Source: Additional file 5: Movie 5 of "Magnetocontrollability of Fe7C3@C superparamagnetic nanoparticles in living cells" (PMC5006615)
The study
The authors give cultured human fibrosarcoma cells (HT1080) superparamagnetic nanoparticles, iron carbide (Fe7C3) in a carbon shell, and film how particles and cells behave with or without a permanent magnet.

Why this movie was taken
It is one of the live recordings made with a magnet, and concerns the movement of whole attached cells carrying different amounts of particles. Cells were incubated with particles for 24 h before live imaging in a glass-bottomed dish at 37 °C and 5 % CO2. A small NdFeB magnet (5 mm cube, 0.15 T at its surface) sat inside the dish; the caption places it below, presumably beyond the bottom edge of the frame. The observed cells were within about 1 mm of it. Single panel, greyscale transmitted light (probably phase contrast), no fluorescent marker; particle agglomerates should appear as black spots or clumps. No clock or scale bar is visible. The methods give one image every 10 min (long recordings) or every 1 min (short ones); which applies here is not stated.

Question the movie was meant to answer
How do cells with different particle loads move over time, relative to the side where the magnet lies?

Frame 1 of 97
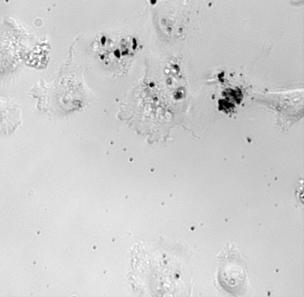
These HT1080 fibrosarcoma cells crawl by pushing out actin-rich lamellipodia, gripping the glass through integrin adhesions, and using myosin contraction to draw in the rear. They also take up particles, which in other cells usually arrive by endocytosis and collect in endosomes and lysosomes near the nucleus. Each particle-filled compartment becomes a magnetic handle: the field gradient pulls on it with a force that grows with the iron it holds and with proximity to the magnet. The experiment asks whether that pull, passed to the cytoskeleton and membrane, can bias or drag a cell that is still anchored and crawling under its own power.

After 24 h of uptake the load is very uneven, giving built-in comparisons. One cell carries a dense mass of agglomerates that hides much of its body, a neighbour holds several separate clumps, the large central cell has a few among pale, vacuole-like compartments, and others look nearly free of particles. Small dark specks on the bare glass are probably particles not taken up. Most cells are spread and attached. The central cell has a broad, ruffled margin facing the magnet, and a lightly loaded cell trails a thin process away from it. This suggests polarity, but one frame cannot show movement or a magnetic cause.

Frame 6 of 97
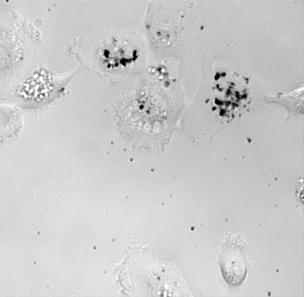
The cells crawl in different directions while their particle cargo is rearranged, so the magnet is not simply towing everything. The central cell keeps ruffling on its magnet-facing side and edges forward, and its internal particles shift farther that way than its margin does. Its lightly loaded left neighbour instead turns sideways, stretching out a tail, and the nearly particle-free oval cell nearer the magnet advances away from it behind a frilled front. Specks on the glass stay put, so these movements are real.

In the heaviest cell, the dense mass opens into many separate clumps, probably because the cell body flattens and motors redistribute the compartments. The other loaded cell's clumps gather in an arc on the magnet side; magnetic pull, attraction between clumps, or packing beside the nucleus could each explain this. A rounded, granular body, probably a loose or dying cell, moves over the left cell. One dark compartment beside the central cell disappears, so it may never have been inside that cell.

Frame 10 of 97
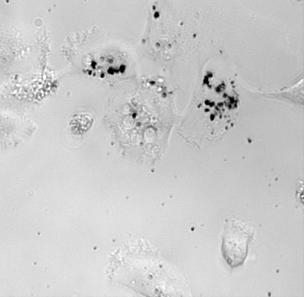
The cells are still steering themselves: the upper group shifts toward the magnet, but not in proportion to load. The lightly loaded central cell pushes its ruffled margin magnetward and reaches a speck that had been fixed to the glass. A similar speck then lies farther inside the margin, suggesting it was picked up and carried rearward by actin flow. Its pale vacuoles enlarge nearby and are probably macropinosomes or swollen endosomes.

The heaviest cell's clumps move mostly sideways, whereas the other loaded cell's clumps shift sideways and magnetward, lining its magnet side while it ruffles on the opposite side. That mismatch fits magnetic pull on the cargo, but also ordinary front-rear polarity. The oval cell keeps retreating from the magnet and retracts its rear.

The granular body that came onto the left cell from outside now stays with it and spreads into many bright granules over it. That cell showed a bare nucleus and few vesicles beforehand, so the granules are probably debris from a dying cell that it holds on its surface or is engulfing. Other unattached bodies appear and vanish between frames.

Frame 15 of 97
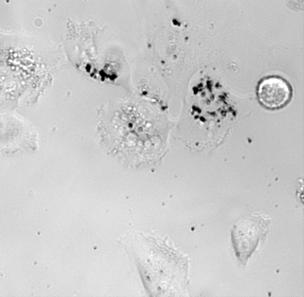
One cell to the right of the heaviest cell abandons its spread shape, probably to divide. Within about one frame it becomes a smooth, refractile ball, and it then shifts toward the heaviest cell, to which a thin process had linked it. Mitotic cells loosen adhesions, stiffen their cortex and swell. Detachment or early death remains possible, so division must be seen to settle it.

The heaviest cell keeps most clumps in a loose ring while ruffling toward the magnet. One dark compartment travels steadily outward into that lamella, against the rearward actin flow expected there. Magnetic pull or kinesin transport could each drive it.

The other loaded cell packs its clumps against its magnet-facing edge while ruffling away, so its cargo lies at the apparent rear. The central cell gains pale vacuoles but advances little. Nearer the magnet, the oval cell draws its rear into a point and moves sideways, while its neighbour reorients its ruffles. Load still does not set direction.

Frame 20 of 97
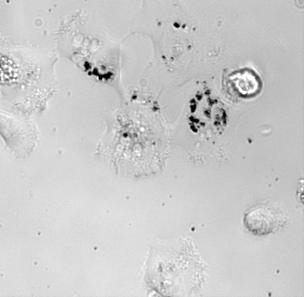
The rounded cell now appears to be leaving mitosis. It stays a ball for several frames, drawing closer to the heaviest cell, then turns brighter and thicker, and within one further frame a flatter, frilled lobe protrudes beside the refractile body. This fits cytokinesis with one daughter above or beside the other, but blebbing or respreading of a single cell is not excluded; two separating daughters would settle it. Rounding for several frames suits 10 min intervals better than 1 min.

The heaviest cell's clumps shift magnetward with its lamella, more as a group than individually, and ring a clear area, probably the nucleus. Its outward-moving compartment reaches the margin and is then lost from view, so expulsion is possible but unproven.

The lightly loaded central cell also advances magnetward, and the speck ahead of it disappears at its front, probably picked up. The other loaded cell compacts its clumps at the magnet side as vacuoles enlarge opposite. The oval cell retracts its pointed rear and moves away, so direction still does not track load.

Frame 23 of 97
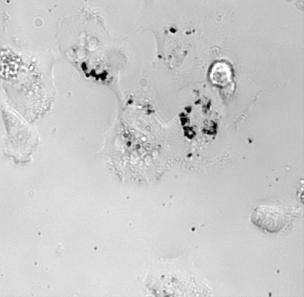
The heaviest cell keeps its cargo around the probable nucleus while spreading a broader, ruffled lamella on its magnet side. Its ring of clumps shifts magnetward and sideways. The clumps that lay over the middle move out to the rim, leaving the centre clear, probably as motors reposition them around the nucleus. A dark compartment appears well out in the lamella within one frame. It may have left the ring or been picked up from outside; its path was not captured.

Cells with little visible load also go magnetward. The cell at far left draws into a point, then opens a ruffled front on that side, and the one nearest the magnet pulls in its rear and advances. This argues against reading the heaviest cell's drift as towing. The other loaded cell still spreads away from its nearly stationary clumps.

The rounded cell has become two unequal-looking parts: a refractile ball, now about three quarters of its earlier diameter and so roughly half its volume, and a flatter lobe that spreads out from beside it. A bleb would not be expected to take half the cell, so this supports cytokinesis, with one daughter still round while its sister starts to flatten. Their nuclei are not resolved.

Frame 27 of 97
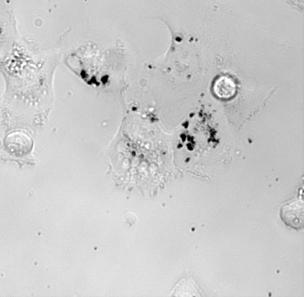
The loaded cells move magnetward here, but their cargo does not behave as if simply pulled. In the heaviest cell the ring of clumps shifts magnetward and loosens, while the lone compartment in the lamella first moves outward, then turns back toward the ring. A steady pull would not by itself reverse it; opposing motors or rearward actin flow probably contribute. The other loaded cell withdraws much of its broad, away-facing front while its clumps edge magnetward, so part of its polarity has collapsed.

The lightly loaded central cell also advances. The cell nearest the magnet tapers its rear and largely leaves the field, while the oval cell crawls sideways out of it. At far left, the spread cell contracts into a smooth oval within about two frames, with ruffles left on its magnet side; this could be rear release or early rounding.

The two probable daughters on the heaviest cell's right behave differently. One stays a small refractile ball of unchanged size, while the lobe beside it thins into a faint sheet with a ruffled edge, as expected if one daughter regains adhesion before the other.

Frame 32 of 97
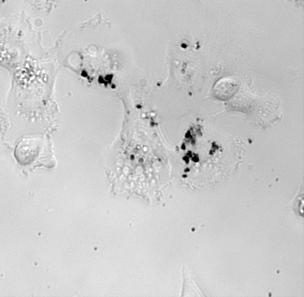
The heaviest cell rebuilds its cargo from a loose ring into a column pointing roughly magnetward, with a smaller group left to one side. The lone compartment that had turned back moves outward again, with a second in line behind it. Chaining of magnetised particles along the field would give this alignment, but so could transport along microtubules. Meanwhile its ruffled front widens sideways, so cargo and leading edge are not locked together.

The other loaded cell packs its clumps tighter with little magnetward movement and pushes out a new ruffled front away from the magnet, so its loss of polarity was temporary. The lightly loaded central cell edges magnetward while its rear narrows.

The contracted cell at far left opens a sideways lamella, favouring rear release over mitotic rounding. The probable daughter that had stayed round, with no change in size, flattens within one frame. Its sister beside it has meanwhile thickened and opened a ruffled front. The two therefore regain adhesion about twelve frames apart; what delays the second is not visible.

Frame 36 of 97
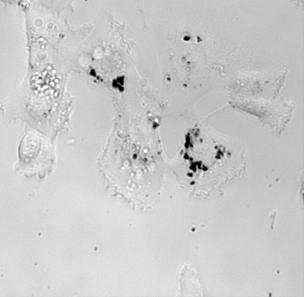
The two probable daughters of the rounded cell now lie side by side as separate spread cells. The one that flattened last spreads until it matches its sister in size, and each opens a ruffled front on the same side. This fits daughters regaining adhesion after mitosis, though their nuclei are not resolved and they still touch.

The heaviest cell captures a particle: a speck long fixed just beyond its margin stays put, then jumps inward over about two frames to the smaller clump group, as expected of adhesion to a ruffle and rearward actin flow. Its column bends into an arc around the clear centre, weakening my chaining idea, although the lower clumps still shift magnetward.

A dark compartment between the central and other loaded cells rides sideways with an advancing thin sheet, then vanishes at its edge, perhaps released. The other loaded cell compacts its clumps and ruffles away from the magnet. Nearest the magnet, the cell's pointed end becomes blunt and ruffled, so it may be reversing.

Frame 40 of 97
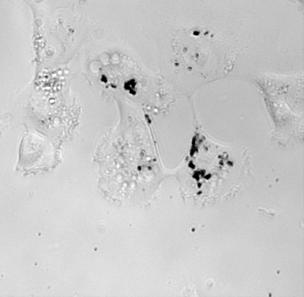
The cells are now pulling on one another as well as on the glass. The right-hand pair, probable daughters, crawl sideways past the field's edge, drawing their shared rear into a tapered, concave border that continues to the upper cell. The thin process toward the heaviest cell is lost within about a frame. Between the central and heaviest cells, the remaining bridge narrows with concave margins, and the central cell's facing side straightens into a taut edge. Contractile actomyosin bundles strung between adhesions would produce these shapes.

The heaviest cell's ring and front move magnetward and sideways, its lowest clumps lining up. The central cell's particles also go magnetward, yet its ruffled front recedes slightly. The other loaded cell loses its away-facing ruffles as its clumps shift mostly sideways, while the lightly loaded upper cell moves away from the magnet. So neighbour tension can also redirect cells, whatever their load.

Nearest the magnet, the blunt end becomes pointed and withdraws quickly, so it was a rear and not the reversal I suggested.

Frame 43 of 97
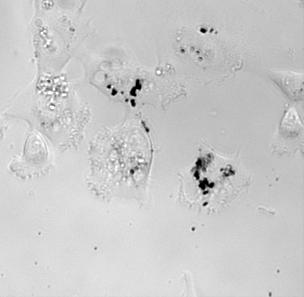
The cells break their mutual tethers, and the heaviest one contracts and moves magnetward. Its remaining thin process to the upper cell is lost within about one frame, and its upper clumps jump toward the magnet in that same step, farther than the lower ones. That timing points to elastic and myosin-driven recoil of the freed rear; magnetic pull may add to it but is not needed. Its bridge to the central cell thins to a thread and then disappears. The central cell's taut edge bows outward, as expected once the neighbour stops pulling, and that cell spreads sideways.

The other loaded cell builds a ruffled front sideways, while some smaller clumps leave one group and move across and magnetward to the larger clump, by motors or magnetic attraction.

The right-hand pair resolves into two tapered bodies, strengthening the case for division. The lower one ruffles magnetward, as does the nearly particle-free cell at lower left, so that direction needs no visible load.

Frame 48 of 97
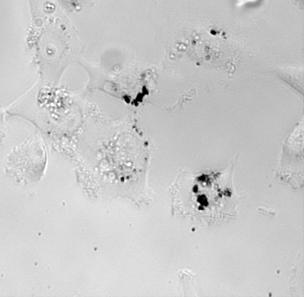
The other loaded cell gathers its cargo at its magnet-facing border: the smaller clumps move sideways and magnetward until they touch the main mass. Whether their membranes fuse is not resolved. Magnetic attraction could finish such a merger, but just below it the opposite happens. A compact clump at the top of the central cell's taut edge breaks into separate compartments, spaced along a thin line running up to the loaded cell, and the leading one moves magnetward. Attraction alone should keep them together, so motors or stretching of a shared process probably contributes; which cell owns them is unclear.

The heaviest cell's ring moves magnetward with its body, while its rear advances more than its front and leaves a drawn-out corner, as expected of contraction against a lingering adhesion. The outermost clump joins the lower group.

The nearly particle-free cell at lower left flattens within about one frame, and the lower probable daughter advances magnetward and spreads, so neither needs heavy cargo. The central cell and its vesicle-rich neighbour extend sheets until they meet.

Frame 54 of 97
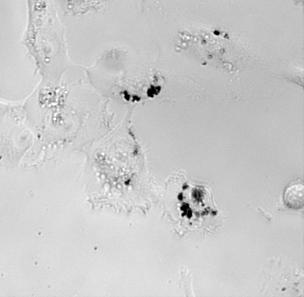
The heaviest cell completes a crawling step: its front and ring of cargo keep advancing magnetward while the anchored corner stretches into a long tail, then the tail retracts within one frame. The rear clump recoils away from the tail's former anchor, farther than the front clumps and partly sideways, so released adhesion and stored myosin tension explain the jump better than magnetic pull. That clump is also blurred, probably lifted as the rear thickens. Earlier, the front captures the fixed speck ahead of it.

The other loaded cell's packed cargo separates sideways into two groups as its ruffled lamella spreads that way. So that merger was reversible contact, and forces inside the cell can outdo attraction between clumps.

The central cell ruffles magnetward while its opposite side narrows toward the loaded cell. The dark compartments follow this tapering edge, so they probably belong to the central cell.

The lower probable daughter rounds up within one frame and shifts toward the field's edge. Its ball is clearly smaller than the sphere that preceded its birth, and a ruffled fringe remains at first, so sudden rear release or partial detachment is likelier than a second mitosis.

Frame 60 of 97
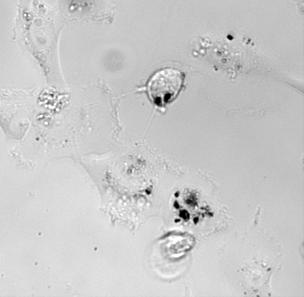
The other loaded cell gives up its spread shape and rounds up. Its lamella withdraws and its edges taper between remaining attachments before it becomes a refractile, near-spherical body over the last two frames, still tied by fine retraction fibres. Cortical contraction with loss of adhesions explains this; mitotic entry is likely, but detachment is not excluded. Its two clumps converge at the magnet-facing pole. Magnetic pull could hold them there, but they lined that side beforehand and shrinkage brings them closer.

As their connecting process thins, the central cell draws its string of dark compartments back into its body, supporting its ownership of them. Its ruffling shifts from the magnet side toward the heaviest cell. That heaviest cell respreads around its cargo with little net displacement, and a lightly loaded cell near the magnet crawls away from it.

The small round cell slides out past the field's edge over two or three frames, so whether it detached or only moved on is not recorded. A refractile body appears below the heaviest cell within one frame, probably drifting in from elsewhere.

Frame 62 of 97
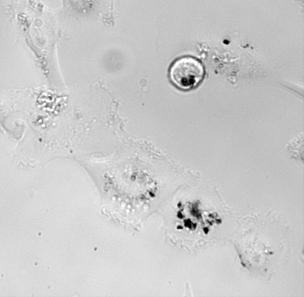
The other loaded cell finishes rounding and goes against the magnet. Within one frame its retraction fibres to the left and toward the magnet are lost, and the near-sphere jumps away from the magnet toward its upper-right neighbour, then shifts only slightly and becomes rounder. Recoil toward a surviving attachment is the likeliest cause, since a loose cell with this much iron would be expected to go the other way. Its two clumps come together but stay at the magnet-facing pole, which fits a weak pull on the cargo inside a still-anchored cell. The smooth outline suits mitotic entry, though no chromosomes are resolved.

The heaviest cell carries its cargo magnetward behind a ruffled front, while the lightly loaded cell beside it crawls away, drawing specks in with its trailing edge. The central cell's ruffled front extends away from the magnet, toward the newly cleared space, as its particles and vacuoles ring the probable nucleus. The refractile body below the heaviest cell vanishes within one frame, confirming it was unattached.

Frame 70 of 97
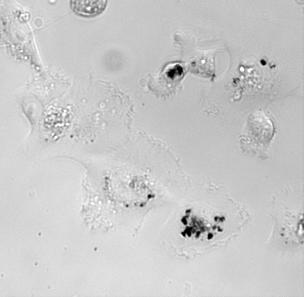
The loaded cell does divide, so the mitotic entry I left open is now confirmed. While round and weakly attached it drifts back magnetward by about a quarter of its diameter over frames 62-64, its cargo pressed against the magnet-facing pole. It splits into two lobes at 65, elongates with blebs near the furrow at 66, and by 67 is two flattening daughters. About an hour from rounding to cleavage would suit 10 min intervals. An actomyosin ring splits the cell roughly sideways to the magnet direction, and almost all the visible cargo goes to one daughter; its sister has at most small dark spots. Unequal inheritance of nanoparticles is reported repeatedly in other dividing cells (PMC7671523). Clustered compartments are hard to share out, so division itself can create unequal loads. Magnetic clumping may contribute.

The daughters, still joined by a thin bridge, open fronts on opposite sides. The loaded one also ruffles magnetward, but its cargo stays behind in the thick body.

The heaviest cell shifts slightly magnetward and widens its lamella as its neighbour crawls sideways and their concave link breaks. The central cell moves its ruffling sideways. A compact, nearly particle-free cell comes in from the right, where the small round cell left, and turns its front magnetward; it may be the same cell.

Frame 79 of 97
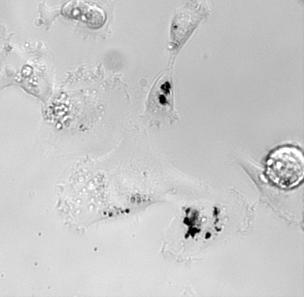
The new daughters now separate along the magnet axis. The loaded one becomes a spindle with a ruffled magnet-facing front, while its nearly particle-free sister crawls farther, the opposite way, drawing their bridge into a thin tether. This matches their loads, but daughters elsewhere also pull apart by traction before abscission, and the cargo sits behind the front.

A vacuole-rich, lightly loaded cell at the right stretches sideways, then disappears within one frame as a refractile ball with vacuoles and dark spots appears against its lower neighbour. It is probably that cell rounding up: the ball is smooth-edged and holds its size for several frames, so mitotic entry is likely, though loss of adhesion or a drifting cell is not excluded. The ball moves steadily magnetward, either pulled or carried, since its nearly particle-free neighbour goes that way too.

The heaviest cell makes no clear net advance; its clumps regroup into two columns beside the clear centre. The central cell ruffles sideways while its particles line up along its taut magnet-side edge. They began near its opposite side, so even this light cargo has crossed the cell magnetward while the front turned elsewhere.

The round cell farthest from the magnet elongates and cleaves into two bodies at frame 76, six or seven frames after rounding, as the loaded cell did. They then share one oval outline, probably by overlapping, though furrow regression is not excluded.

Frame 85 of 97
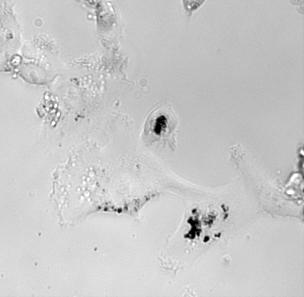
The loaded daughter breaks free of its sister and releases its rear in two steps. Their tether is lost by frame 81, when the nearly particle-free sister recoils away, soon leaving mostly a pointed end in view. The loaded daughter advances little until frame 84, when its anchored tail retracts, its body rounds and its cargo jumps magnetward; by frame 85 its clumps merge as it respreads. Timing points to adhesion release and myosin recoil, though magnetic pull could assist.

The refractile ball at the right becomes two lobed at frames 83-84, seven or eight frames after it rounded, close to the loaded cell's timing. Division is therefore likely; blebbing at the field's edge is possible. Its nearly particle-free neighbour turns its pointed end into a ruffled front facing away from the magnet.

The round cell farthest from the magnet sends a ruffled sheet magnetward, favouring respreading after division. The central cell's particles form one row along its tense, concave edge. The heaviest cell withdraws its sideways ruffles and rearranges its clumps with little net advance.

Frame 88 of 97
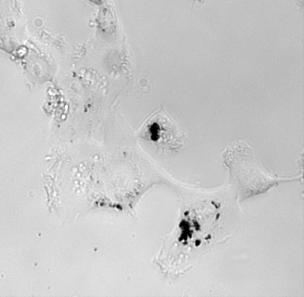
The loaded daughter changes direction without its cargo following: its ruffled front swings sideways into open space, while its clumps compact and slip magnetward and toward the opposite side. A point on that side reaches the central cell's edge. Nuclear repositioning, anchorage or magnetic pull could each hold the cargo back, but pull on the cargo plainly does not set the front.

The heaviest cell pushes a broader, vacuole-bearing ruffled front magnetward, yet its clumps travel mainly sideways, and the inner one joins the main column. Its bridge to the central cell is under more tension: the magnet-side arch deepens, and nearby particles fall back into the central cell, breaking up their row. Actomyosin contraction explains this inward movement.

The nearly particle-free cell beside them widens its away-facing ruffle and gathers in its rear, drawing a thin process toward the field edge. The two-lobed ball there leaves view between frames 87 and 88, so its division remains unproven.

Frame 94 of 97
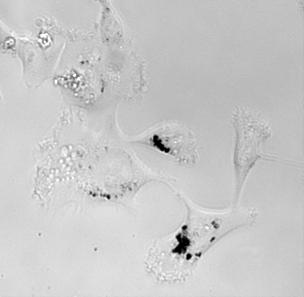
The heaviest cell makes its clearest late advance magnetward, against tethers behind it. Its ruffled front rounds into a broad fan and its clumps follow, packing tighter, while the link to the central cell thins to a curved strand. Its sideways lamella collapses by frame 92 into a taut edge ending in a small ruffled tip, concentrating protrusion on the magnet side. Magnetic pull may assist, but the active front suggests crawling.

Its nearly particle-free neighbour crawls the opposite way, stretching a tapered tail toward it. The central cell's magnet-side edge and particle row also move away from the magnet, so membrane and cytoskeletal forces outweigh any pull there. A dark particle lies just outside the row at frame 91; one seems farther out next, then shifts sideways and disappears, perhaps released cargo or drifting debris.

The loaded daughter lengthens sideways, and its clumps swing into an oblique row aligned with its body. That rotation suggests cell shape is now repositioning the cargo, which had lagged behind its front.

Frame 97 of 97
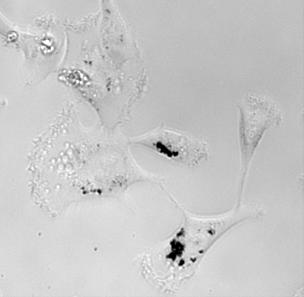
The cells end the recording pulling apart while still tethered. The heaviest cell keeps crawling magnetward: its ruffled fan advances somewhat farther than the clumps, which follow as a group, so the front leads and the cargo is carried. Its link to the central cell tightens into a thin, nearly straight strand but holds, as the central cell spreads a continuous ruffled lamella the opposite way and its particle row shifts with it, slightly away from the magnet.

The nearly particle-free neighbour loses its process to the field edge within one frame, then crawls away from the magnet, drawing its tail into a long thread to the heaviest cell. The loaded daughter extends sideways, and its cargo follows and turns further along the body. The upper sheet narrows to a point at the central cell.

Across the movie, load did not reliably set direction. Magnetic pull may bias cargo position and assist the heaviest cell, but without a no-magnet comparison here, adhesion, actomyosin and neighbour tension explain most of the movement.

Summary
HT1080 cells crawl by actin-driven protrusion, adhesion and myosin-powered rear release, while particle-filled compartments, probably endosomes and lysosomes, ride inside as possible magnetic handles. At the likely 10 min interval, the movie covers about 16 h.

Early on (frames 1–23, about 3.5 h), the heaviest cell opens its dense cargo into a ring around a clear, probably nuclear, zone and pushes a lamella magnetward. Lightly loaded and nearly particle-free cells go various ways. A neighbour rounds at frame 13 and probably divides at 18–19: the ball left behind has about half the volume, and the daughters respread about twelve frames apart. By frame 43 the heaviest cell has broken tethers to its neighbours and recoiled magnetward; at frame 54 it retracts its tail.

The other loaded cell rounds up around frame 60, cleaves at 65 and gives almost all its visible cargo to one daughter. The sister recoils away by frame 81. The loaded daughter releases its tail at 84, moving magnetward, then turns sideways. By frame 97 the heaviest cell is the attached cell that has gone farthest magnetward, still tethered to neighbours moving the other way.

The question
The movie answers this partly. The heaviest cell's cargo travels farthest magnetward, about 4.5 times the width of a rounded cell. The other loaded cell's cargo and the lightly loaded central cell's particles each travel about 3 widths (frames 1–97), so distance does not follow load step by step. In the central cell, part of that is cargo crossing from its far side to its magnet-side edge; the cell itself moves less. Direction does not follow load either: nearly particle-free cells go both ways, and the loaded cell ruffles and recoils away from the magnet (frames 15, 61). The heaviest cell's largest single step coincides with tether loss (41–42), but an almost equal one (61–62) has no visible release. Open space on the magnet side could also guide these cells. Magnetic forces on internalised particles can bias migration of other adherent cells (PMC7555211), so a pull is plausible; with so few cells and no matched magnet-free tracking, causation stays unproven.

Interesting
1. Division makes unequal loads (frames 64–70). Clumped compartments may be inherited as a block, leaving a nearly particle-free sister. In a companion recording without a magnet, one dividing cell left visible clumps in both daughters. That is one cell against one, and unequal inheritance is known without any magnet claim (PMC7671523). I am confident of the unequal split here, but not that magnetism causes it. Scoring many divisions with and without the magnet would test this.

2. Crawling cells clear particles from the glass. Fixed specks vanish or move inward at advancing fronts (frames 10, 17, 35, 50), while two specks outside the cells' paths persist to frame 97. A companion recording without a magnet shows the same clearing, so the pull is not needed. Load may therefore keep changing during the experiment. I am fairly sure of capture, less of internalisation. Confocal imaging with a membrane dye, with and without endocytosis inhibitors, would separate the two.

3. Cargo settles on the magnet side more reliably than cells move there. It lies at the magnet-facing pole as the loaded cell rounds (frames 60–64), lags when its daughter turns (88), and in the central cell moves from the far side to the magnet-side edge by frame 79, though the front points elsewhere. In another recording with the magnet, a cell's clumps stay mostly on the magnet side as it turns. The magnet may position organelles more readily than whole cells. This is still tentative, because polarity and nuclear position can also place cargo. Moving the magnet mid-recording, with labelled lysosomes and microtubules, would test it.

